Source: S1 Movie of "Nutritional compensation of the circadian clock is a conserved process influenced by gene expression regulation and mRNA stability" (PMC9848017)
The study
The authors ask how the circadian clock of the filamentous fungus Neurospora crassa behaves at different nutrient levels, and screen gene knockouts, mainly of kinases and RNA regulatory proteins, for altered responses. They also test selected genes in human cells.

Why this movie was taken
It is part of the basic description of the wild type (ras-1+). The strain carries luciferase under the frq clock box, so light reports transcription from a core clock gene promoter; total signal can also depend on how much fungus is present. The fungus grows along a race tube, a long tube of agar medium, its growth front meeting fresh medium. A: zero nutrient (0% glucose, 0% arginine). B: high nutrient (0.5% w/v glucose, 0% arginine). Each panel has the tube image above a plot of background-corrected luminescence against hours in constant darkness (DD): blue for A, yellow for B. Tubes were first kept in constant light at 25°C. A CCD camera took one 10 to 15 min exposure every hour. No scale bar.

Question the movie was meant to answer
How does the clock reporter signal behave over several days in darkness, in time and along the tube, and does it differ between the two glucose levels?

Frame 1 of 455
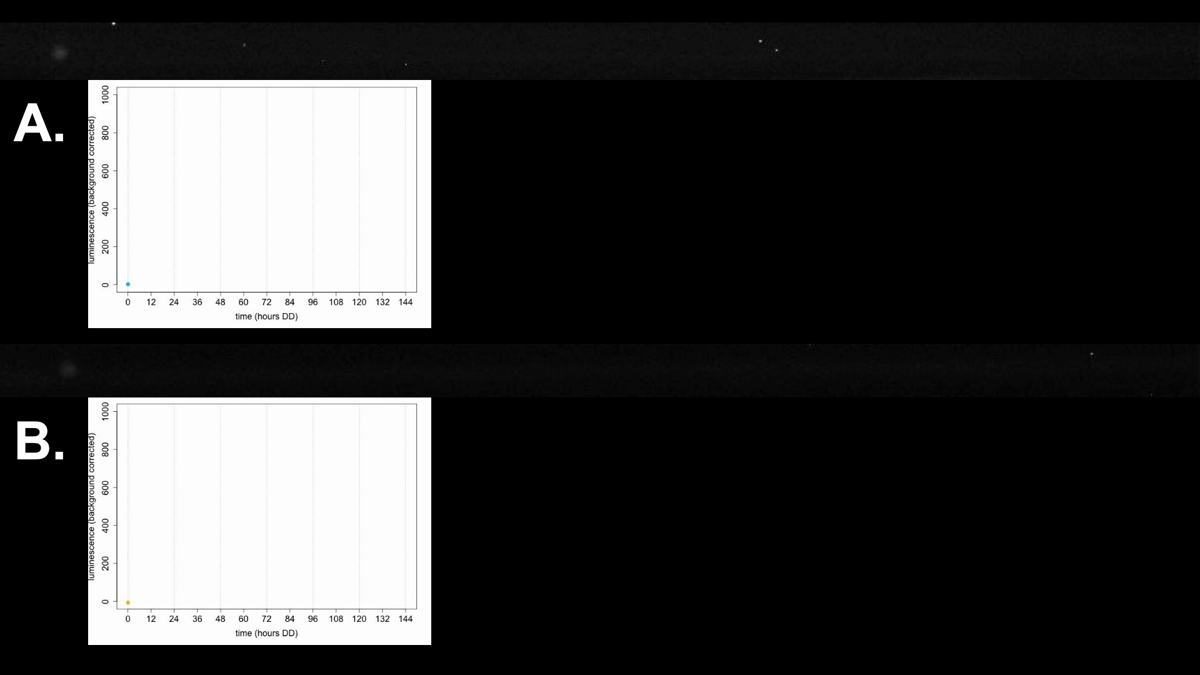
Each tube has been inoculated with Neurospora, which grows as a network of connected hyphae extending at their tips into fresh agar, although only the inoculum can be seen so far. From other work, the clock in these cells is a negative feedback loop. The White Collar Complex (WC-1 and WC-2) binds the clock box of the frq promoter and drives transcription. FRQ protein, with its partner FRH and casein kinase 1, then inhibits the complex (PMC7746235) until FRQ is itself phosphorylated and inactivated, a cycle of about 22 hours. Constant light holds the loop in one state, so moving to darkness normally sets every nucleus to about the same phase, near dusk. Luciferase here reports clock-box activity, and the comparison asks whether the loop keeps cycling when hyphae get no added glucose.

At 0 hours DD, both colonies are barely emitting: a faint, diffuse glow sits at one end of each tube, probably the inoculum, and both plots read near zero. Little biomass and FRQ repression built up in the light could each explain this. The remaining agar shows only a weak, even glow, probably afterglow from the light, and is presumably uncolonised; the isolated sharp points are more likely detector or cosmic-ray hits than fungus. No nutrient difference is apparent yet.

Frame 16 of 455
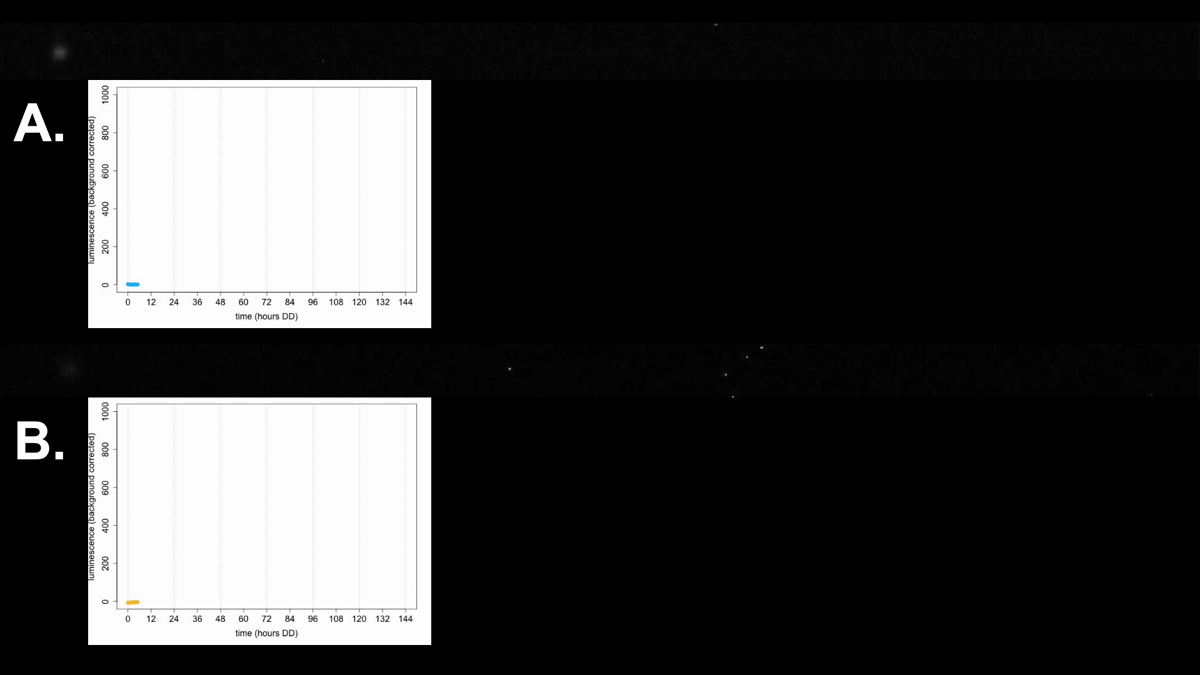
Over the first 5 hours of darkness, both inocula brighten slightly to about 2 hours and then begin to dim, while both plots stay near zero. Frq clock-box output is therefore probably being shut down at both glucose levels. From other work, loss of light removes the light-activated WCC drive on frq, while FRQ made in the light keeps the remaining complex inhibited, so frq transcription falls for several hours. Ordinary firefly luciferase is long-lived in Neurospora, with a half-life of about 8 hours at 25°C (PMC3877077), so enzyme already made or still being translated could carry the light up briefly after the promoter slows. Low biomass alone could explain the flat traces but not a glow that turns over in place.

The fed inoculum loses about half its brief maximum by 5 hours and the starved one less than a fifth, so the starved inoculum is the brighter. Both signals are small, which makes this weak evidence for a nutrient effect. The even background fell in the first hour, fitting afterglow. Neither glow advances along the tube, but dim hyphae could be extending undetected.

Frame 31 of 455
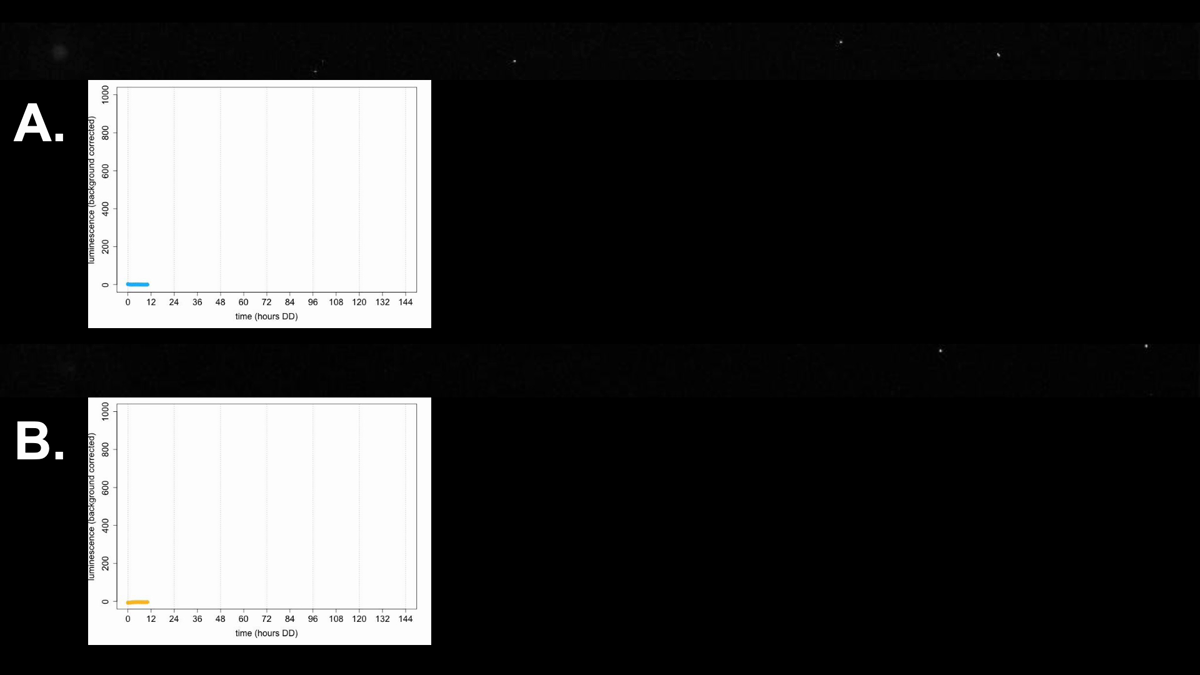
Clock-box output reaches its trough in both colonies between about 5 and 10 hours of darkness, with no clear rise in frq transcription yet. Both plots remain flat near zero. The starved inoculum nearly halves its light and the fed one, already much fainter, loses a little under half; both bottom at about 9 hours.

This dimming fits luciferase made earlier being lost faster than a repressed promoter replaces it. From other work, frq transcription recovers only as FRQ becomes heavily phosphorylated and stops inhibiting the WCC, and light output lags because luciferase must first be made. Falling luciferin supply or metabolic activity could also dim both inocula, so this is only modest support for repression. That they bottom at the same hour suggests the loop reaches this point on a similar schedule with or without glucose.

Neither colony shows a glowing front moving into the agar. Because this reporter reveals hyphae only when they transcribe from the clock box, growth during the trough could go unseen, and the faint difference between the tubes still says little about glucose.

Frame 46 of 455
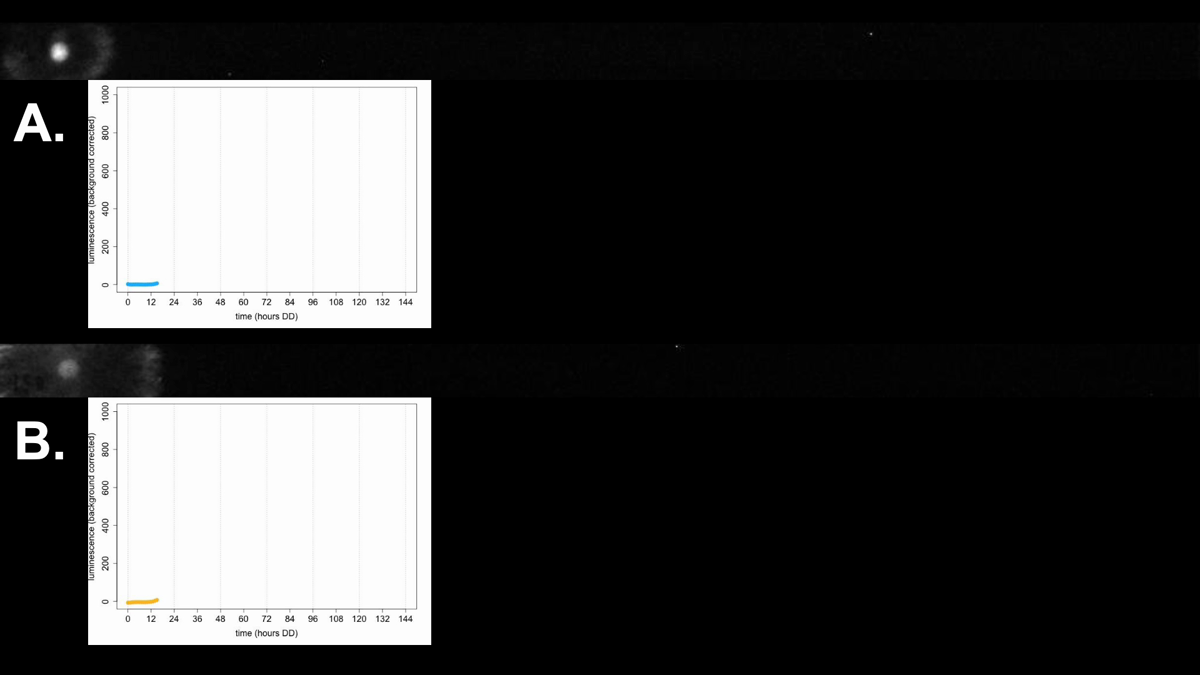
Both colonies are leaving the trough: from about 11 to 12 hours of darkness frq clock-box output rises, and by 15 hours both traces have just begun to climb. The old inoculum and the young hyphae at the margin brighten together within a few hours. A fixed patch of old mycelium brightening roughly tenfold in 4 to 5 hours argues for the promoter switching back on rather than for added biomass alone. Underneath, FRQ has probably become phosphorylated enough to stop inhibiting the WCC, so starved hyphae seem to reach this step at about the same time as fed ones.

The growth front already lies well beyond the inoculum when it lights up, so hyphae extended unseen, and the front's later speed suggests that much of this happened during the dark trough. The high-glucose front is nearly twice as far from its inoculum, consistent with faster extension, and its colony glows more broadly. The starved colony concentrates its light in the inoculum with a fainter rim, perhaps because its outgrown mycelium is sparse.

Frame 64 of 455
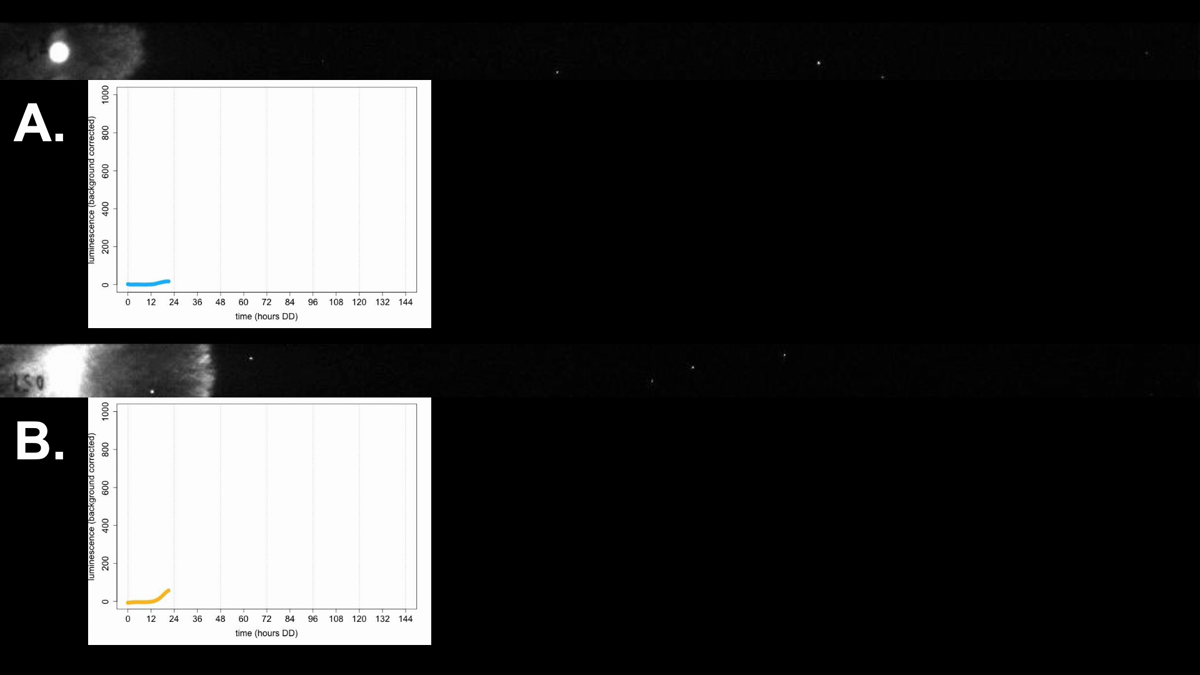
Both colonies are now in the rising phase of their first dark cycle, with the WCC probably driving the frq clock box as FRQ inhibition lifts. Their outputs diverge between about 15 and 21 hours. The fed trace climbs steeply to about 60 and is still rising. The starved one reaches only about 20 and is flattening, perhaps near its first peak, though no fall shows yet.

The fed colony's light builds first in the inoculum, then spreads across neighbouring mycelium into a broad band, reversing the earlier picture of a brighter starved inoculum. Glucose probably supports denser hyphae there, and more luciferase per hypha. Total light cannot separate these from stronger clock-box activity, so the gap is not evidence of a weaker starved clock.

Tip growth continues at both levels, with the fed front advancing about 1.7 times as fast. In both colonies the margin outshines the mycelium just behind it, probably because young tips are packed with cytoplasm and nuclei. The starved margin does this too, as a lobed rim, so its hyphae are transcribing from the clock box well away from the inoculum.

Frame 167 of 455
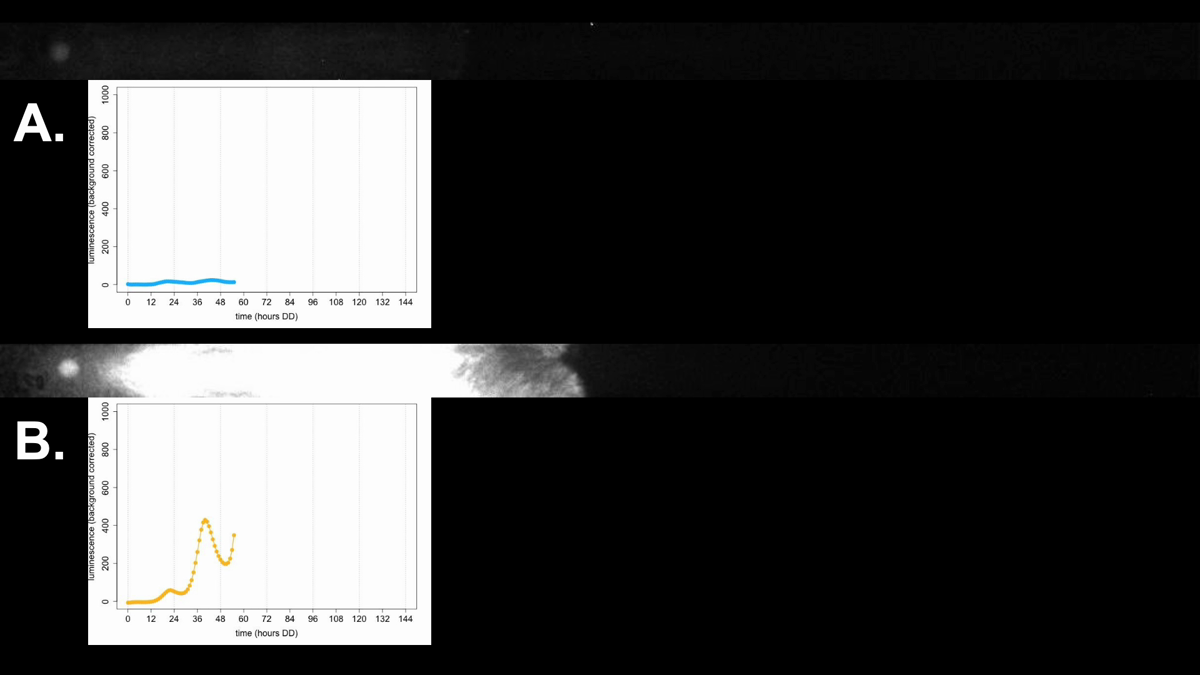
Both colonies are running a self-sustained clock: in constant darkness, reporter output has risen and fallen twice, probably as new FRQ inhibits the WCC and later loses that ability through phosphorylation. The fed trace peaks near 22 and 40 hours (about 60, then 430) and is climbing again. The starved trace peaks near 21 and 44 hours at only 20 to 25 and is now low. The starved peaks and troughs now come a few hours later, but two cycles over changing biomass cannot fix the period.

In the fed colony, established mycelium around the inoculum brightens and then dims without moving, and the middle of the colony dims and brightens again, so growth alone cannot explain the rhythm. Growth probably helps enlarge the second peak.

Starved hyphae have sped up: their front, which advanced at about 60% of the fed speed before 21 hours, now covers nearly 90% of the fed distance. The slow start was therefore probably a lag in establishing the colony rather than a lasting cost of missing glucose. Their much fainter light suggests sparser mycelium, less luciferase per hypha, or both, with the loop still cycling.

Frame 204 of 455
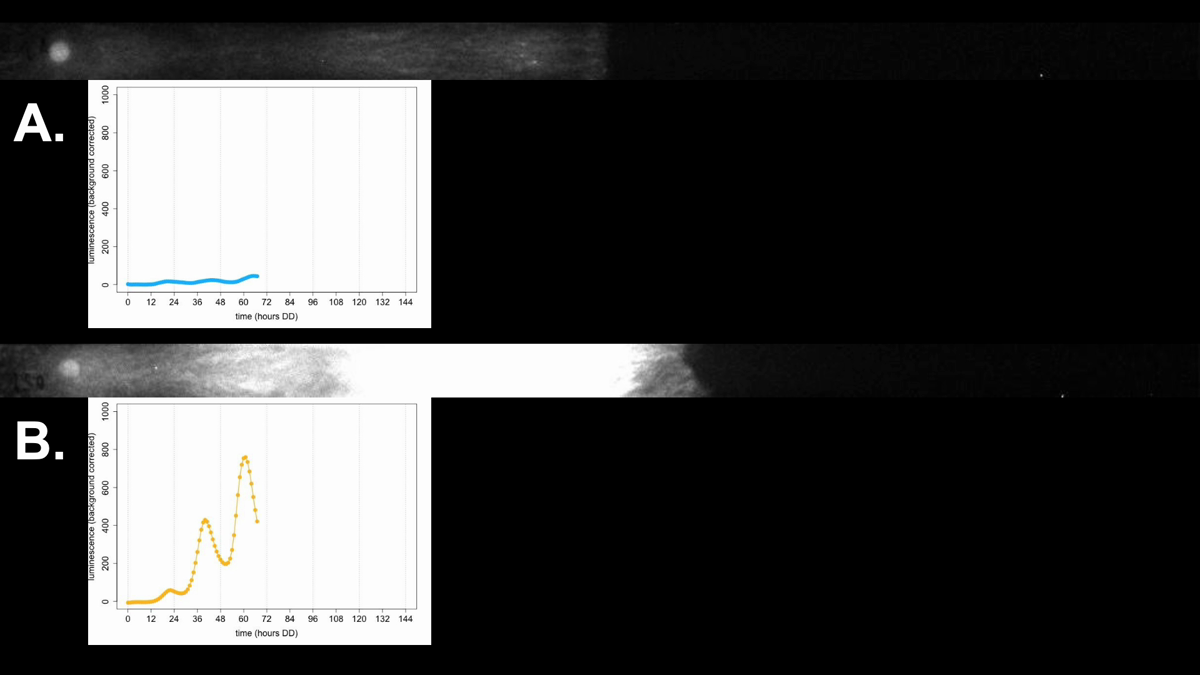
The two clocks are no longer turning together between about 55 and 67 hours. Fed output peaks near 61 hours at about 760 and falls to about 420, while starved output climbs from its trough and only crests, at about 47, near 65. The starved loop is probably running later, with FRQ repression returning after it has in fed hyphae, though a third peak on a changing colony does not settle period.

Fed mycelium near the inoculum brightens, then dims while still in place, and the dimmed zone widens outward. The inoculum peaks at about 61 hours, as the summed light does, so older hyphae need not lead in phase; they may simply hold less luciferase and drop below the clipped display level sooner.

In the starved colony the young mycelium behind the front peaks near 64 hours and the inoculum near 68, a real phase difference because this light is not clipped. Its third peak tops the earlier ones, probably because there is more mycelium. The starved front now advances about a quarter faster than the fed one, so sparse, exploratory growth likely continues without glucose; low light is not slow extension.

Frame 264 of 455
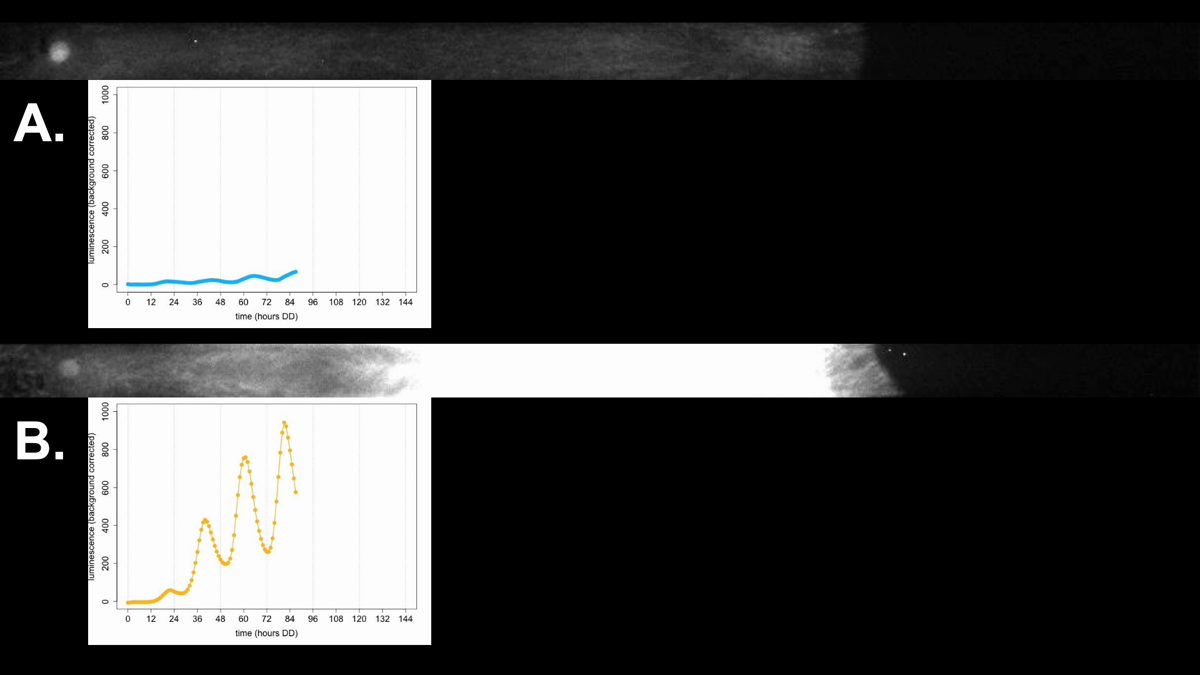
The fed clock completes a fourth cycle while the starved clock, about a third of a cycle behind, is only now cresting. Fed output falls to about 260 near 72 hours, peaks near 940 at 81 hours and drops to about 575 by 87. Starved output bottoms near 77 hours and reaches about 70. Recent fed peaks are 20 to 21 hours apart, against about 22 for the starved ones so far, so the growing lag suggests a slightly slower starved loop. Growth can still shift the peaks of summed light.

Fed mycelium from the inoculum out to the middle of the colony passes its trough within an hour or two of 72 hours, and the older half peaks at 80 to 82, together with the summed light. The fed hyphae therefore cycle nearly in unison, and the outward-widening dim zone reflects brighter young mycelium leaving the clipped level later, not older hyphae leading in phase. Starved mycelium dims along its whole length, then young mycelium behind the front peaks near 83 to 85 hours while the inoculum is still brightening, so its hyphae are spread over several hours of phase.

Starved tips still advance about 30% faster and have nearly caught the fed front, so colonised length cannot explain their far weaker light.

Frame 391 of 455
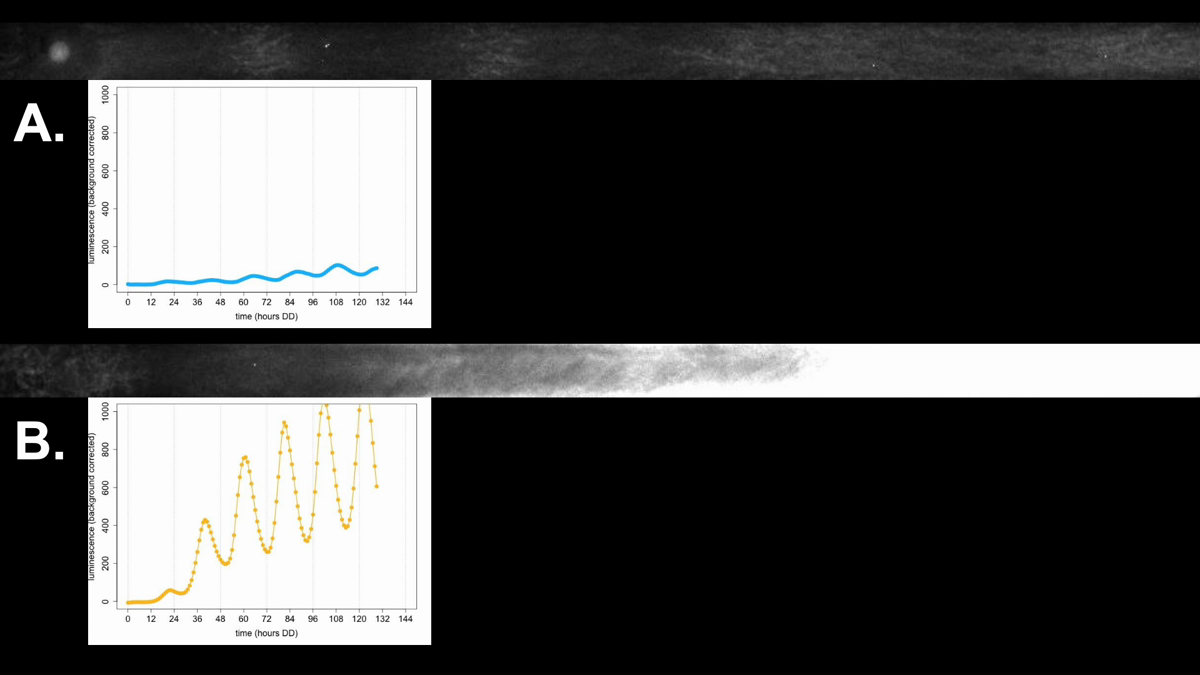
Both clocks keep cycling through the fifth day of darkness and into the sixth, and the starved loop still runs slightly slower. Fed output peaks near 102 and 123 hours, above the plot's ceiling, with troughs near 93 and 114. Starved output peaks near 88 and 109, the latter at about 100, with troughs near 98 and 121, so the trough lag has grown to about 7 hours: fed output is now dropping through 600 while starved output climbs to about 90. Starved cycles of roughly 22 hours against 20 to 21 show sustained, nearly compensated timing despite a roughly tenfold or greater difference in light.

The fed colony's brightest zone shifts outward with the front in successive cycles. Older mycelium still brightens each cycle, but the inoculum end has faded, probably through local nutrient depletion or ageing.

Starved tips overtake the fed front at about 97 hours and leave the imaged stretch about 7 hours before it, confirming that extension does not depend on added glucose. Behind them, fixed brighter patches sit about a day's growth apart, perhaps denser mycelium laid down rhythmically, though conidiation cannot be identified here. These patches pass their latest trough up to 7 hours before the mycelium between them, so the starved colony is a mosaic of phases, whereas fed sites dim almost in unison.

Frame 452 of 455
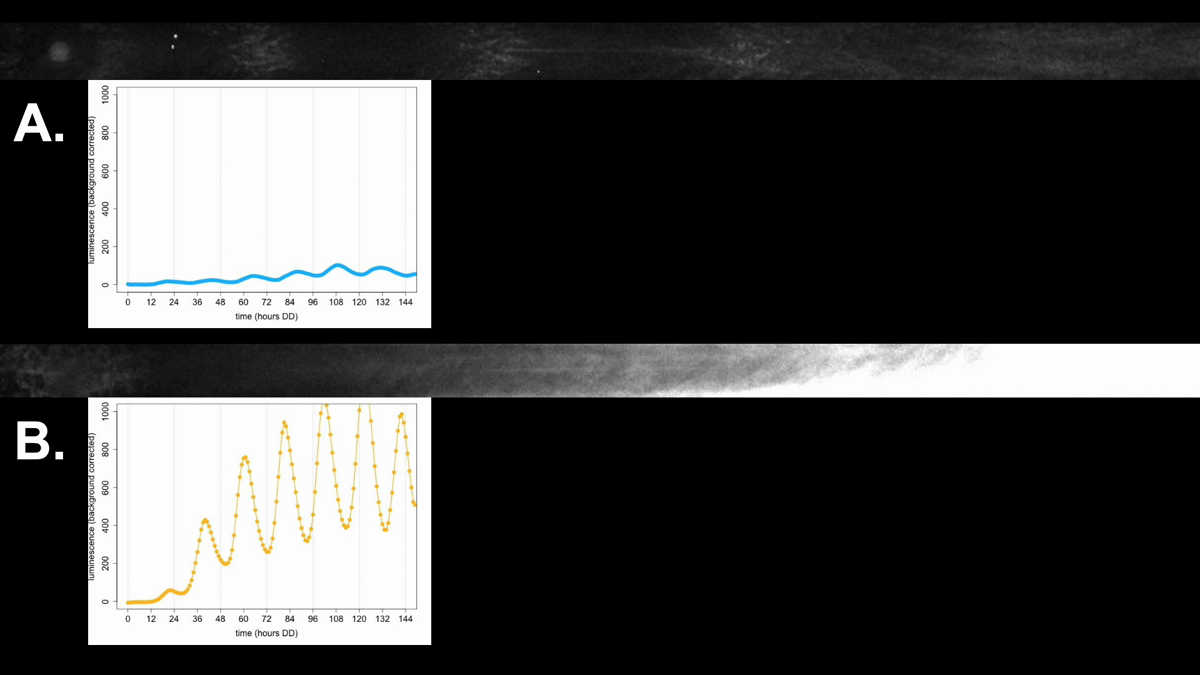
Both loops still turn over late in the sixth day and into the seventh, now almost in opposite phase. Fed clock-box output bottoms near 133 hours, peaks just under 1,000 at 142 and falls to about 500 by 149. Starved output peaks near 131 at about 90, bottoms near 145 and has just started rising. Fed peaks remain about 20 hours apart and starved ones about 22, so the trough lag widens to roughly 11 hours, though shallow starved troughs are hard to time.

Both latest peaks fall below their predecessors. Starved and fed tips have both left the imaged stretch, so little new length is added while older hyphae likely run down. That supports growth having enlarged earlier peaks.

Fed mycelium again brightens and dims in place, with troughs at about 134 hours and peaks at 141 to 143 across every region dim enough to time, so old and younger hyphae stay nearly in unison. Starved patches, three of them with feathery hyphae, persist through the trough, so they are probably lasting density differences rather than passing waves of frq transcription. They are also ahead in phase: two of them peak near 127 hours against 134 or later between them, and the outer patches are already brightening again.

